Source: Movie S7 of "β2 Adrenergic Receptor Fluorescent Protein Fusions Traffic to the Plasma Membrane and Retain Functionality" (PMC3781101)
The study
The authors fuse the mouse β2AR, a G-protein coupled receptor, at its carboxyl terminus to each of seven fluorescent proteins. They express the fusions in OP 6 cells, a mouse olfactory placode line with long extensions and numerous filopodia, and test whether the tags alter where the receptor is found and how it responds to ligand.

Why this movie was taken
It is one of a set of live time-lapses, one per fusion, of cells given the β2AR agonist isoprenaline (10 µM). Here a single cell transiently expresses β2AR::AFP; AFP is a far-red protein (TagRFP657 with a T10K change). Red shows the tagged receptor; there is no other marker. One panel, laser scanning confocal (25x water objective, excitation about 630 nm, collected above 650 nm). The movie has 5 frames covering 20 min after isoprenaline exposure; the methods give one single-plane image every 5 min for these time-lapses. No clock or scale bar is printed.

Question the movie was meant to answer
Does the distribution of the tagged receptor within the cell change after isoprenaline is added, and if so how, where and when?

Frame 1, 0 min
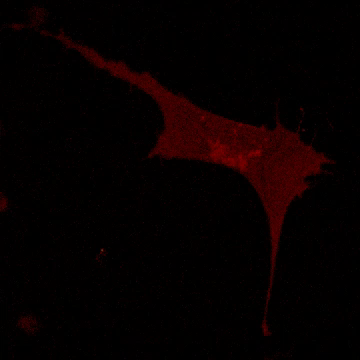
The β2AR is a seven-pass receptor that normally sits in the plasma membrane, where an agonist makes it activate Gs and raise cAMP. Work in other cells shows what follows: GRK kinases phosphorylate the receptor's tail, arrestin binds, and clathrin-coated pits carry receptors into early endosomes within minutes, to be recycled or degraded. The AFP tag sits on that same cytoplasmic tail, so the experiment asks whether the fusion still redistributes under isoprenaline; internalisation should turn a smooth surface signal into scattered puncta.

At this first time point the receptor still looks largely unredistributed. β2AR::AFP spreads almost evenly over the cell body, down both long extensions and into fine filopodia, as expected of a membrane protein that diffuses freely. No nuclear shadow or bright rim stands out, probably because the cell is thin and the optical section takes in broad sheets of its upper or lower membrane; a diffuse intracellular pool cannot be excluded. A brighter, irregular patch near the cell's middle is probably newly made receptor in the Golgi, or a recycling compartment, which is common in transient expression. Only a few faint puncta lie elsewhere in the body, perhaps constitutive traffic, giving a low baseline against which to judge endocytosis.

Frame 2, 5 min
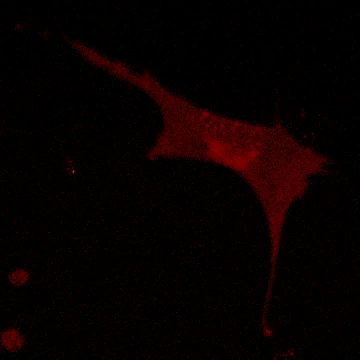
The central β2AR::AFP pool fills out in the first five minutes under isoprenaline, while the rest of the cell keeps its diffuse receptor. The strongly labelled part of the pool roughly doubles in area and the pool brightens by about a sixth. Early internalised receptor could be joining a recycling compartment there. But the cell edges are softer, and the filopodia and the far tip of one extension have faded, so a changed focal plane, probably into the thicker cell centre, could also reveal more of a compartment that was already full.

Receptor has not clearly gathered into scattered endosomes. Slight mottling and a few spots between the pool and the nearby margin are a little stronger than at the start and could be the first endocytic structures. In HEK293 cells, β2AR reaches resolvable early endosomes within about 4 to 5 min of agonist (PMC3924264), so this stage would be expected, though it is weak here.

The body's margin between the fine filopodia, on the side away from the pool, now lies further in, with broken receptor-bearing strands beyond it. The cell may have drawn in that edge and left strands behind, but with focus changed at the same time, retraction and receptor loss from these processes cannot be separated from defocus.

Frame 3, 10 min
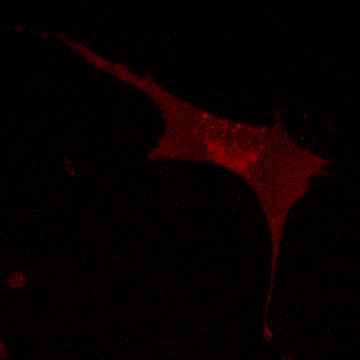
Β2AR::AFP is now gathering into vesicles, the first clear redistribution into puncta since isoprenaline. Between 5 and 10 min, the number of distinct puncta between the central pool and the nearby cell margin nearly doubles. The brightest sit where faint marginal spots lay at 5 min, so those were probably early endocytic structures. The delay fits receptors entering by small, unresolved vesicles that then fuse into early endosomes large enough to see.

The central pool has turned from smooth to lumpy without growing further, as if endosomes were crowding against or joining it, perhaps carried inward along microtubules by dynein. Sharper focus explains only part of this: the far extension tip is clearer, but edges are still softer than at the better-focused start, which showed few puncta.

The response is local and partial: the extensions and outer cell body keep a diffuse signal, so much of the receptor has not visibly moved. Between the puncta the diffuse signal has dropped back from its 5 min rise to roughly the level of the rest of the body. That may be receptor gathering into vesicles or simply less blur from the pool.

The margin beside the fine filopodia is still drawn in although the extension tip has returned, so a small retraction of that edge is probably real.

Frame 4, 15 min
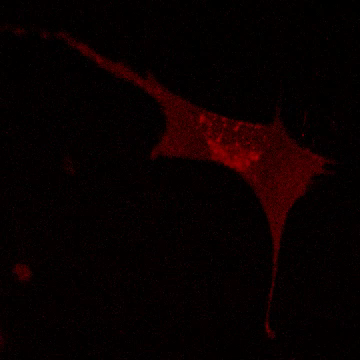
The endosomes that appeared by 10 min are now being rearranged rather than clearly multiplying. Scattered β2AR::AFP puncta between the cell margin and the central pool have partly given way to short rows and elongated spots, and some reach the pool's edge. Endosomes lining up, fusing or forming tubules would produce this, and it fits transport along microtubules; in other cells dynein drives most long inward runs of early endosomes (PMC3167862). However, vesicles cannot be matched one to one across five minutes, so the direction of travel remains a guess.

The ground between the puncta looks darker mainly by contrast: its diffuse receptor is no lower than on the far side of the pool and close to that of the outer body. This zone therefore shows no true nuclear shadow, and the nucleus cannot be placed from the receptor. The pool's compact, central shape still suits the Golgi or recycling endosomes, which usually sit beside the nucleus. It is not obviously larger, so net delivery into it in this interval is unproven.

Receptor still spreads diffusely through both extensions and the outer body, slightly dimmer than before. Entry may be nearly balanced by recycling, which is well known for β2AR, or much of the receptor may simply not have internalised.

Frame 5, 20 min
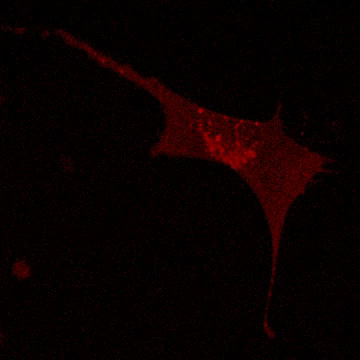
Β2AR::AFP is now concentrated in more discrete, rounded endosomes, so the redistribution persists to 20 min, with no sign of a return to the starting pattern. Their number has hardly changed since 10 min, but they stand out more. The blurred, elongated spots of 15 min have largely given way to compact puncta, several along the cell margin facing the pool. Rab5-driven fusion probably helps early endosomes round up and enlarge. The marginal puncta could be fresh uptake or receptor recycling outward.

The central pool has broken into beads, with a large spot at its inner edge. The cell edges are no sharper than at 15 min or at the start, when the pool had less grain, so this favours clustered endosomes contributing to it rather than Golgi receptor alone; a small change of plane could still add to it. A fine row of puncta joins margin and pool at a place where a fainter row lay from the start, consistent with a lasting microtubule track that now carries more receptor.

A few brighter spots stand out within one long extension, perhaps local endosomes. Diffuse receptor persists through the cell but is dimmer than at the start, by roughly a seventh, while the pool has kept its early gain. Together these fit receptor moving from a diffuse to a clustered state, although bleaching would also dim it and one optical plane cannot give the internalised fraction. Internalisation therefore looks partial.

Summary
The β2AR normally signals from the plasma membrane through Gs. In other cells, agonist leads to GRK phosphorylation, arrestin binding, clathrin-mediated uptake and sorting for recycling or degradation. Here, at 0 min, β2AR::AFP spread almost evenly through the cell body, long extensions and filopodia, with an irregular central pool and a few faint puncta. By 5 min the strongly labelled part of the pool had roughly doubled in area and then stayed that size; focus changed at the same time, so delivery of internalised receptor is possible but unproven. By 10 min distinct puncta, probably early endosomes, had nearly doubled in number between the pool and the nearby cell margin. By 15 min these had partly become rows and elongated spots. At 20 min the puncta were compact, brighter and about as many, the pool was beaded and a few spots showed in one long extension. Endosome fusion and transport along microtubules would explain this, but neither was seen directly. Diffuse receptor persisted throughout, dimming by roughly a seventh, so redistribution was partial. The margin beside the fine filopodia also drew in slightly, mostly in the first five minutes.

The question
Yes, the tagged receptor's distribution changes, and the movie answers the question partly. The pool fills out between 0 and 5 min; the 10 min frame first shows clear puncta between the central pool and the adjacent margin, and the 15 and 20 min frames show that they persist and reorganise. The tag therefore does not prevent clustering into vesicle-like structures, which is consistent with agonist-driven internalisation. An untreated β2AR::GFP cell from the same study already held many central vesicles but showed no net rise in them over its five frames, which supports an agonist effect, although it is another fusion and another cell. One β2AR::AFP cell, without its own untreated control, membrane or endosome marker, cannot prove that isoprenaline caused the change or that the puncta came from the surface. Focus shifts and five-minute gaps leave the exact onset, the internalised fraction and the direction of transport unresolved.

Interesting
First, puncta concentrate between the central pool and the nearest margin, while the broad outer body stays almost diffuse. Uptake may be local, or vesicles may be carried there quickly; the nucleus cannot be located from the receptor signal. I am fairly sure of the pattern, unsure of the cause; imaging clathrin, Rab5 and a nuclear dye every few seconds, with and without nocodazole, would separate these.

Second, the central pool fills out before clear puncta appear, then becomes beaded by 20 min. Internalised receptor may join a Golgi or recycling compartment, or a new focal plane may show more of a compartment already full. Edge sharpness at 20 min is no better than at the start, so the beading is probably real. I am moderately sure of that; surface-labelled receptor, Golgi and Rab11 markers, and cycloheximide would test the pool's origin.

Third, a bright spot at the margin and a fine row between margin and pool recur near the same sites in all five frames, beginning before clear redistribution, and both are strongest at 20 min. They could be a stable endocytic site or long-lived endosome and a lasting transport track, or membrane folds. Identity between frames is uncertain; fast z-stacks with clathrin and microtubule markers and a surface dye, before and after agonist, would distinguish them.

